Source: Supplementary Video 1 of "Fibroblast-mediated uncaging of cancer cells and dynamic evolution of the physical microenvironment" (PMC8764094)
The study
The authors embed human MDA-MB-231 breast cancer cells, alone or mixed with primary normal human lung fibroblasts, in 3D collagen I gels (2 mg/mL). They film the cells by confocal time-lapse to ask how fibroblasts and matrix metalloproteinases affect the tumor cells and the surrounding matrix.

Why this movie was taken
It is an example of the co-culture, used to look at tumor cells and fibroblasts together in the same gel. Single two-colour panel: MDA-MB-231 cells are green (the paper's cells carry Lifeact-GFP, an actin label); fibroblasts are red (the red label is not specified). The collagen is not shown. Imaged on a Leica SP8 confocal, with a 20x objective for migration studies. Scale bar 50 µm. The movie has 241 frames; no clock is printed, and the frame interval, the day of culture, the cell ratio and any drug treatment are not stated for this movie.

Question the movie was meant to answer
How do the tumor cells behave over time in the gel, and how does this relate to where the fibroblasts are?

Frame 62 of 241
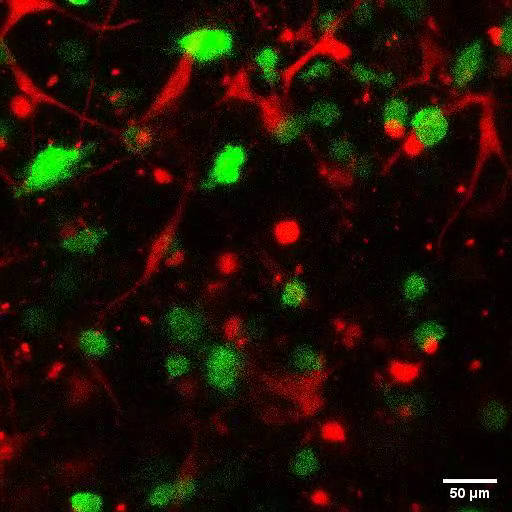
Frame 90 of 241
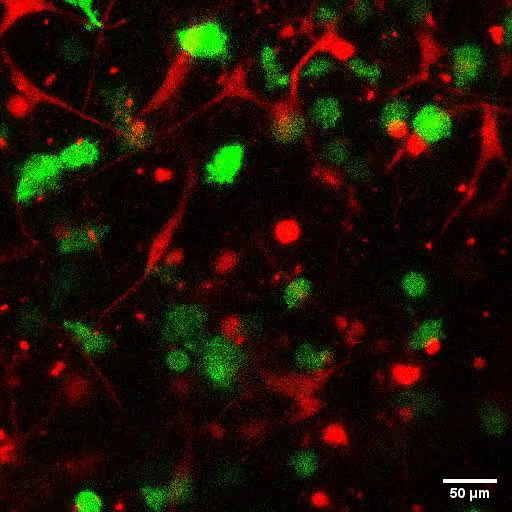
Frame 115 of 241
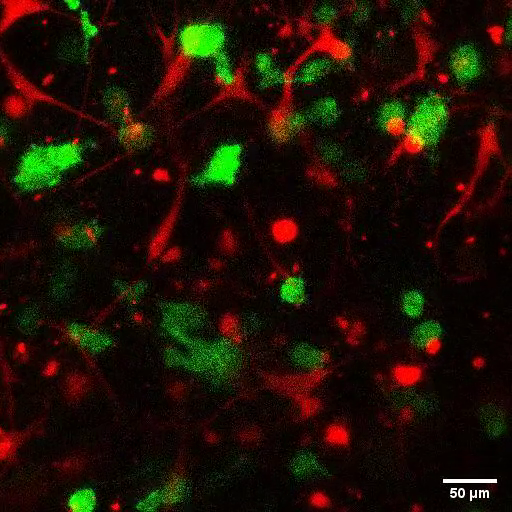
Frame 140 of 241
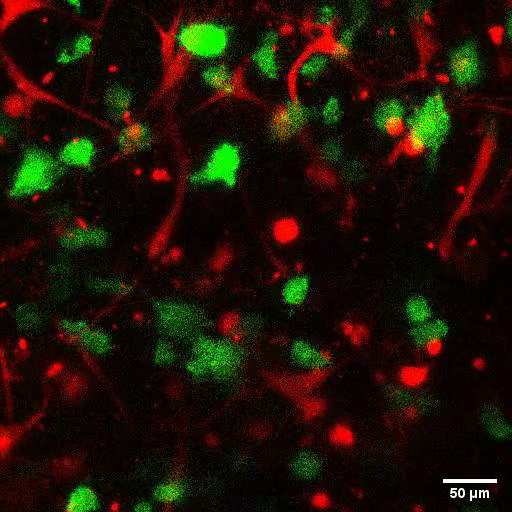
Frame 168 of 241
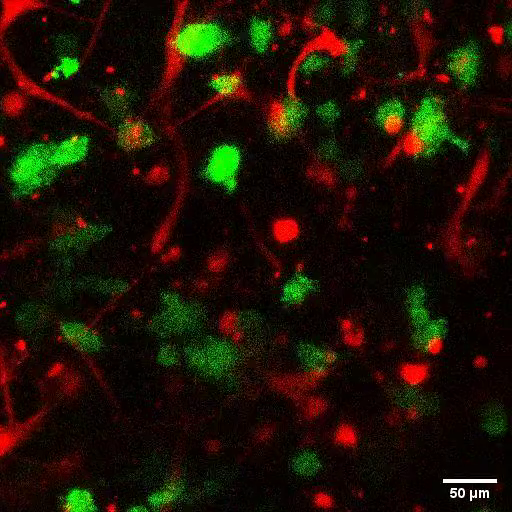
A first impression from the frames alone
A second tumor cell may capture and internalise a fibroblast-label particle. In the frames, a small fibroblast-label particle lies outside the bright cell until the cell extends to it at about frames 62-69. It then sits on the cell edge as an overlapping spot (about frames 76-172). From about frames 179-186 it appears inside the Lifeact profile, and it shifts with the lobe until the end. The notes describe only one capture, by the migrating cell near the top left. A second, slower sequence of touch, edge and interior suggests that these tumor cells repeatedly take up fibroblast debris, vesicles or nibbled membrane (inference). MDA-MB-231 cells can ingest particles and matrix (established), but such uptake could also change signalling or motility.

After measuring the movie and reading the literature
Tumor cell pulls a fibroblast-coloured speck off matrix
One breast cancer cell rests for about a hundred frames against a small speck carrying the fibroblast colour, then pulls it out of place and carries it along, although the movie cannot show whether the speck ends up inside the cell or only on it.

What cannot be shown comes first: the movie is one 2D panel, so whether the speck is inside the cell is untested, and the one available substitute, a dark hole in the Lifeact signal, was negative.

Red specks are scattered through this co-culture gel, and the authors treat such fluorescent debris as markers attached to collagen. One of them does not stay put. At frame 1 it is free of any visible fibroblast and lies beside a dim, out-of-focus tumor cell. A bright tumor-cell lobe reaches it at frames 62-64. For about a hundred frames the lobe swells and retracts against it, yet the speck keeps near its gel position, varying by 0.75-1.31 µm per axis against 0.35-1.04 µm for two outside specks. It is not wholly passive: its small movements already follow the lobe, with slopes of 0.20-0.55, as if it were tugged on a tether.

At about frames 168-180 the lobe closes over it and it moves about 10 µm inward in 16 frames. Afterwards its position follows the lobe with a slope near one, and it finishes up to 15 µm from where gel drift would have left it, the largest shift of 32 tracks. Rank alone proves little, since a track that never met a tumor cell came second. Step correlation with the lobe rose in x but not in y. The speck lies 5.8-11.2 pixels inside the outline, yet comes back near the border around frame 225.

So the observation stands for this cell. Capture and carriage are very likely (about 92%). Uptake is about even (52%), with dragging on the surface at 40%. A second cell in the same field also seizes a red body, which rides at its rim. That is 2 captures in 1 movie, uptake proven in 0 of 2. Another speck touching this cell pair was not taken. "Repeatedly take up" is therefore wider than the data. The three other movies cannot test it.

The paper does not report this in the text, supplementary legends, Figs 1-2 or SI Fig. 5; it only excludes cell-attached debris from tracking. The behaviour is of a known kind: MDA-MB-231 cells engulf dead cells and mesenchymal stromal cells. What is left is the filmed sequence in collagen, tethered contact and then detachment, in one cell. A practical consequence, by inference, is that gel-marker debris can be displaced by cells. The source of the speck and any effect on the tumor cell are untested.

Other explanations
The first three, with internalisation at 52%, add to 100%.
1. Surface attachment: dragged on the top, bottom or a fold of the cell. FOR: no Lifeact hole; about 100 frames at the edge; the other captured body at the rim. AGAINST: deep in the outline for most of frames 176-241. About 40%. Not separable from uptake without depth.
2. Local gel deformation: the cell pulls collagen and the speck rides with it. FOR: edge-phase tugging with slope 0.2-0.55 shows the cell does pull it while it is tethered. AGAINST: slope about 1 afterwards; the neighbour and the speck below the cell do not follow. Deformation finer than 27 µm is not excluded. About 5%.
3. Projection overlap with a fixed speck. FOR: single 2D panel; the paper uses z-projections for tracking. AGAINST: the speck leaves its gel-fixed position by 8-15 µm. About 3%.
As to the origin of the speck: nibbling of a living fibroblast is unlikely (under 5%), since no fibroblast process is seen joined to it.
Tracker swap, spliced frames or bleed-through: not supported; the move was checked frame by frame, the red signal is present before contact, and there are no duplicate frames.

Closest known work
Nearest: PMC9818278 (opened by keyword passages). MDA-MB-231 cells engulf red-stained, hyperthermia-treated cells of their own type (the two tumor lines 1.5-1.9%, not significantly above fibroblasts at 0.6%). Same line and same kind of act; differs in whole dead cells of the same type, cultured on coverslips and scored in stained images.
PMC10561721 (opened by keyword passages): GFP MDA-MB-231 engulf DsRed mesenchymal stromal cells by a phagocytosis-like mechanism. Same tumor line, stromal donor; differs in whole cells and not small matrix-bound specks.
PMC8198754 (opened by keyword passages): MDA-MB-231/MSC fusion; cites Bartosh 2016 on cannibalised MSCs, which I did not open.
PMC6695441 (abstract only): non-professional phagocytosis as a general feature of tissue cells.
PMC11967428 (abstract only): triple-negative breast cancer cells take T-cell proteins by trogocytosis.
Left as new: only the filmed sequence in 3D collagen with fibroblasts (tethered contact, then detachment and transport), one cell.

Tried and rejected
Lifeact hole as proof of a vacuole: negative, indistinguishable from random points in the lobe; compressed video and near-resolution size mean it does not exclude uptake.
Rise in step correlation after release as proof of carriage: not supported in y (0.64 before, 0.51 after), only in x; the slope change is what remains.
Displacement rank as a capture detector: not specific, since a non-capture ranked second.
Further captures among 62 long red tracks: only 4 had green above 110 in at least 18% of frames, 2 of them the known events; the other two were not viewed one by one.
Video 4 for repeats: too coarse.
A first radial-profile script failed and was rerun.
Effects on signalling or motility: not testable here.

